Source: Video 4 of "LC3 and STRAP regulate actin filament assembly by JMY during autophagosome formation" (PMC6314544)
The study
The authors image fluorescently tagged proteins in living human U2OS cells, and use knockout cells and purified proteins, to ask how the actin nucleation activity of JMY is regulated in the cytoplasm and how this relates to autophagy.

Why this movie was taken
It is a live view of JMY together with filamentous actin. A U2OS cell co-expresses JMY-mCherry (red; JMY is seen as cytoplasmic puncta) and GFP-F-tractin (green), a live-cell probe for filamentous actin; overlap looks yellow or orange. The matching figure describes the cells as normally fed; the movie's own labels do not state the feeding condition. Single merged panel, spinning-disk confocal, 60x objective, 37°C. The printed clock runs from 0 to 20 s over 21 frames, about 1 s apart. Scale bar 5 µm. White arrowheads were added by the authors to mark selected spots.

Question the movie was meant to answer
How do JMY puncta behave over time, and what relation, if any, do they have to filamentous actin?

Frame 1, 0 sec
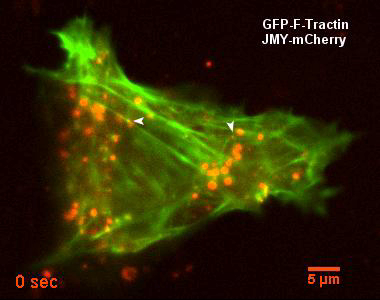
JMY sits on small structures in the cytoplasm of this U2OS cell, in among the actin it could help to build. From other work, JMY's C-terminal region has tandem WH2 domains, which gather actin monomers into new filaments, and a segment that activates the Arp2/3 complex to make branches. Its N-terminal region binds the autophagy protein LC3, giving a plausible route onto autophagic membranes. Such a nucleator must be restrained in the cytosol and active only where needed; on a vesicle, local actin assembly could remodel the membrane or push it along.

F-tractin shows the cell's standing actin: stress fibres span the body, and a dense, probably protrusive, network fills one corner. JMY forms many puncta, from round bodies about 1 µm across, often clustered, to fainter specks. The two arrowheads mark small spots, one apparently at the end of a thin actin strand and the other by a faint filament, which could be a tail of newly built actin or an existing fibre passing by. Overlap alone cannot decide, because filaments above or below a punctum also coincide with it. Nor does one frame reveal motion, so the test is whether puncta move with actin trailing behind them. JMY here is also tagged and expressed from a construct, which may enlarge or multiply puncta.

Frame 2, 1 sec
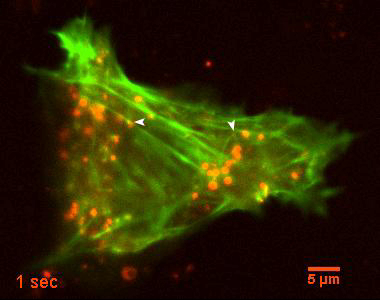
Most JMY puncta hold their places over this second, while a few move, so the JMY-bearing structures do not all behave alike. The clusters on either side of the cell only jostle, as membrane bodies tethered or crowded in the cytoplasm would. Beside the second arrowhead, one large punctum shifts about 0.8 µm toward its neighbour, which barely moves, so this is not drift of the whole cell. F-tractin shows no distinct strand behind it. Its speed would suit a motor on microtubules, which are unlabelled here, as well as a brief actin-driven push, and one step cannot separate these.

The faint spot at that arrowhead seems to advance a few tenths of a micrometre, with a thin, curved actin strand still leading back from it. This is the arrangement expected if JMY builds filaments behind a moving punctum, though it could also be sliding along an existing fibre. The other marked spot shifts only slightly along its strand. The stress fibres hardly change, providing a stable reference.

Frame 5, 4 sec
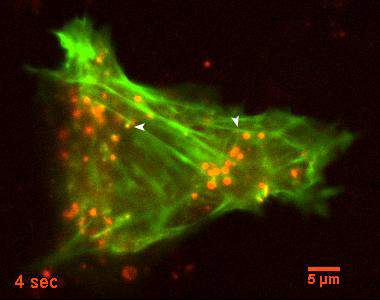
Two populations of JMY puncta are behaving differently: large bodies start, stop and jostle, while the marked small spots keep travelling beside actin. The large punctum near the second arrowhead takes another half-micrometre step, then nearly stalls, and the clustered ones reshuffle in place. That fits tethering, or brief motor pulls, better than sustained propulsion.

The faint spot at the second arrowhead continues about 0.9 µm in 3 s, roughly 0.3 µm/s, with a faint strand still leading back from it toward the cluster. Actin-propelled endosomes and bacteria move in this range, so local filament assembly is plausible, but so is transport along an existing fibre. At the first arrowhead, a compact spot rich in both JMY and F-tractin pulls off the strand's end, leaving a redder, actin-poor companion behind. Its sideways departure weakens simple sliding along that strand. Whether the two split or merely overlapped before is unclear.

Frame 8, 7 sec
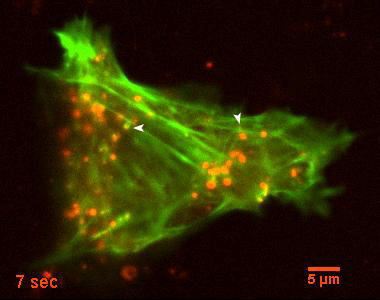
The large JMY-bearing body near the second arrowhead shuttles back and forth rather than travelling steadily. It jumps about 1.3 µm away from that arrowhead in one second, pauses, then returns about 1.5 µm in another. F-tractin shows no trailing strand at either reversal, so opposing microtubule motors or an elastic tether are likelier than actin propulsion. This also shows that the earlier near-stall was only a pause.

The faint JMY spot keeps its heading, advancing about 0.5 µm at roughly 0.2 µm/s and reaching a standing actin cable. A thin actin strand still curves back behind it, although by the end the returning large body lies over the part next to the spot. Slow, persistent motion continues to fit filament assembly behind the spot, but sliding along an existing fibre is not excluded.

At the first arrowhead, the actin-rich JMY spot creeps only about 0.2 µm. F-tractin signal now seems to bridge it to the nearby strand end, perhaps a short tail or a remaining attachment.

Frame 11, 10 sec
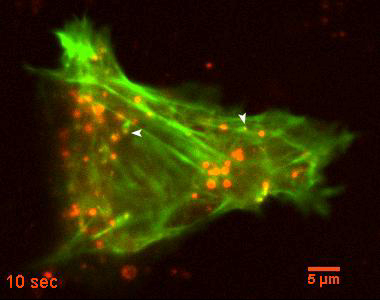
Both marked JMY spots now have actin building up behind them. The first moves on about 0.7 µm in 3 s, away from the strand end, while a short, F-tractin-rich segment lies directly behind. That segment was hard to separate from the spot before, so the earlier "bridge" now looks more like a trailing tail. Filament assembly at the JMY-bearing surface is probable, though the merged signals cannot show where new actin is added.

The second spot turns on reaching the standing cable and follows it at about 0.3 µm/s, and F-tractin there brightens sharply from 8 s, by about a third over what the cable showed before. By 10 s a bright streak about 1 µm long lies behind the spot. The large JMY body overlaps the spot at 8 s, but the streak remains after it leaves, so it is not the body's own signal. New filaments laid beside the cable are likelier than plain sliding, which would not brighten it. JMY at this spot is also clearer after the contact, through focus or, as a guess, transfer.

The large body runs about 3.4 µm in 3 s without a clear tail, which favours microtubule motors. Elsewhere, an unmarked small JMY spot leaves an actin-rich patch beside the thick bundle at the cell's tapering corner, moving about 0.7 µm in the last 2 s with a thin F-tractin strand behind.

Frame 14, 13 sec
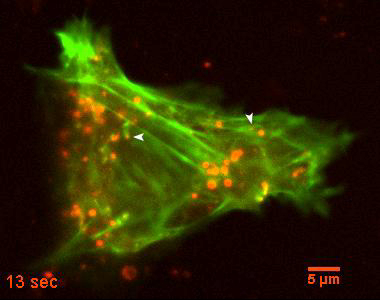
Two marked JMY spots now lead lengthening actin tails, the strongest evidence so far for assembly behind them. The first JMY spot advances about 0.9 µm in 3 s while the far end of its F-tractin-rich tail stays nearly still, so the tail grows from roughly 1.5 to 2.3 µm. Towing a fixed piece of actin would have dragged the far end along, so new filaments are probably being added near the JMY-bearing surface and left behind. Unfolding of a compact tail or sliding out along a faint pre-existing filament remains possible, and JMY's own contribution is not tested here.

The second spot covers about 0.9 µm beside the cable, dimming as it nears a large JMY body. F-tractin rises at each place as the spot arrives and stays raised after JMY has moved on, while the streak's rear stays put, so it lengthens from about 1.1 to 2 µm. A passive rider on the cable would leave no such trail.

The unmarked small spot near the tapering corner moves faster, about 0.4 µm/s, and its thin trail also remains in place. The shuttling JMY body slows from its fast run to about 0.3 µm/s, still without a distinct tail. Speed alone thus cannot identify actin-driven movement; a lengthening tail is the better indicator.

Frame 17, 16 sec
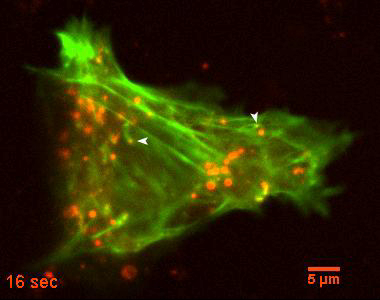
The first marked JMY spot keeps driving forward as its actin tail lengthens, as expected if filaments grow just behind it and stay in place. JMY advances about 0.9 µm in 3 s (near 0.3 µm/s) and veers sideways, while the tail's far end barely moves. The tail is now about 3 µm long and bends with the path. This second interval of growth makes simple unfolding less likely, and no filament is visible ahead for the spot to follow, though a faint one could be missed. If elongation alone sets the speed, each filament would add roughly 100 subunits per second, which would need something like 10 µM of available actin monomer. Which nucleator makes them remains untested.

The second spot also moves at about 0.3 µm/s and now veers off the cable, drawing a separate thin F-tractin branch where no such bright filament was visible before. That weakens sliding along the cable and strengthens assembly behind this spot; its trail is nearly 3 µm long. It draws level with the large JMY body without visibly merging, so its earlier dimness was not fusion.

The shuttling JMY body turns back slowly and dims, perhaps shifting in focus, again without a distinct tail. Near the tapering corner, F-tractin brightens around another small JMY spot that has hardly moved yet.

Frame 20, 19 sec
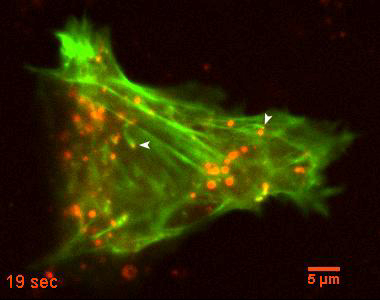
The actin tail behind the first marked JMY spot is still growing, for a third interval in a row, which favours sustained filament assembly over a single burst or unfolding. JMY stays at the tip and advances about 0.8 µm in 3 s, while the tail's far end barely moves, so the curved tail now reaches nearly 4 µm. F-tractin is now strongest just behind JMY and fainter in the older part, whereas at 13 s the older end was the brighter. That would fit new filaments forming at the front and older ones disassembling, although the far part may be tilting out of focus.

The second spot travels just over 1 µm, clears the large JMY body and extends its own F-tractin branch, now distinct from the cable. The whole trail is close to 4 µm long and is also fading at its older end. Two tails ageing in the same direction make turnover likelier than a focus change.

Near the tapering corner, the small JMY spot moves about 1 µm away from the actin-rich patch around it, leaving a bright stub of F-tractin behind. Behind the second spot, a large JMY body, probably the shuttling one, brightens and moves about 1 µm the same way, mostly in one step and again tailless, as intermittent motor pulling would produce.

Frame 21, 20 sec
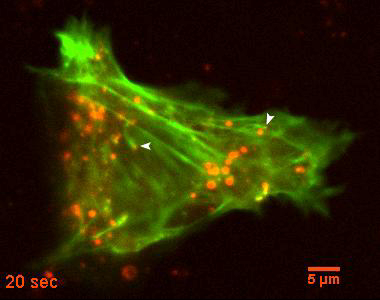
The actin tails at both marked JMY spots are still being extended as the movie ends, so assembly is sustained rather than fading out. The first JMY spot advances about 0.3 µm in this second, its usual pace, with F-tractin brightest just behind it and the older curved part nearly still. JMY looks dimmer at the tip, which may be bleaching or a small focus shift, because the motion has not slowed.

The second spot, now faint, moves a few tenths of a micrometre farther past the nearly stationary large JMY body, and F-tractin appears at the tip of its branch, bringing the whole trail to a little over 4 µm. The body farther behind, probably the shuttling one, slips back about 0.3 µm without a tail, consistent with motor pulling or tethering.

Over 20 s, then, both marked spots give convincing lengthening comets, and two unmarked small spots near the tapering corner show shorter ones. Most JMY puncta, including the large bodies, show no tail. JMY's presence on a structure therefore does not seem enough for visible actin assembly, which probably needs local activation. Proving that JMY itself builds the tails would require mutants or knockouts.

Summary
JMY is an actin nucleator that can gather monomers and activate Arp2/3; other work shows it binds LC3, a route onto autophagic membranes (PMC4532831). In this U2OS cell it marks many cytoplasmic structures, but over 20 s only a few, all small, show an actin relation beyond overlap. Stress fibres stay nearly still, so punctum movement is not cell drift.

At the first arrowhead, a small JMY spot leaves the end of an actin strand by 4 s. By 10 s an F-tractin-rich segment trails it. From 10 to 20 s JMY leads at about 0.3 µm/s while the tail lengthens to roughly 4 µm and its far end barely moves, so filaments are probably assembling near JMY and staying behind.

The second marked spot travels about 5.5 µm in 20 s. It first has a faint strand behind it, then from 8 s leaves a bright F-tractin trail beside a standing cable, and from about 14 s veers off as a separate branch. The trail's rear stays put while it grows to just over 4 µm. Two unmarked small spots near the cell's tapering corner leave shorter trails (8–14 s and 16–20 s). Large JMY bodies mostly jostle; one runs about 3.4 µm between 7 and 10 s without a visible tail, probably by microtubule motors.

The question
The movie answers much of it. JMY puncta behave in at least three ways: most stay or jostle, one large body shuttles without a tail, and a few small spots move persistently at the head of lengthening F-tractin tails. The tails are clearest at the first spot (10–20 s) and second spot (8–20 s): actin appears where the spot arrives and remains after JMY has moved on. That strongly suggests actin-driven motility for these puncta. The cable may still guide the second spot at first. Many other puncta merely overlap actin. This movie cannot show that JMY builds the tails, what membrane the spots carry, or how JMY is regulated. Video 6 of the same study bears on the first point: with the Arp2/3 inhibitor CK666, far fewer JMY spots travel more than 1.5 µm in 10 s (3 of 320 tracks, against 37 of 217 without it), though these are different cells and the tracking is simple.

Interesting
1. The spots with tails are small and faint, while large, JMY-rich bodies lack visible tails, so JMY amount may not set activity. Large bodies may be inactive, tethered or expression aggregates. In Video 2, the mobile spots the authors mark are small and LC3-rich, whereas large clustered JMY bodies look LC3-poor, so membrane identity may matter. Confidence is moderate, from four comets. Tag endogenous JMY, add LC3 and membrane markers, and score tails against size.

2. F-tractin is brightest just behind JMY and fades in the older tail (19–20 s). Both marked tails fade oldest part first while a stress fibre hardly changes, which favours assembly at the front and disassembly behind. Confidence is high for the gradient and moderate for the cause, since focus may contribute. Photoactivate tail actin, image in 3D, and compare JMY mutants lacking WH2 or Arp2/3-activating function.

3. A JMY body beside a curved, F-tractin-rich patch persists at a concave stretch of the cell edge from 0 to 20 s, with little travel. It could be a stalled comet, an endocytic site or an adhesion. Its persistence is clear, its identity a guess. Adhesion and endocytic markers, plus actin FRAP, would distinguish these.

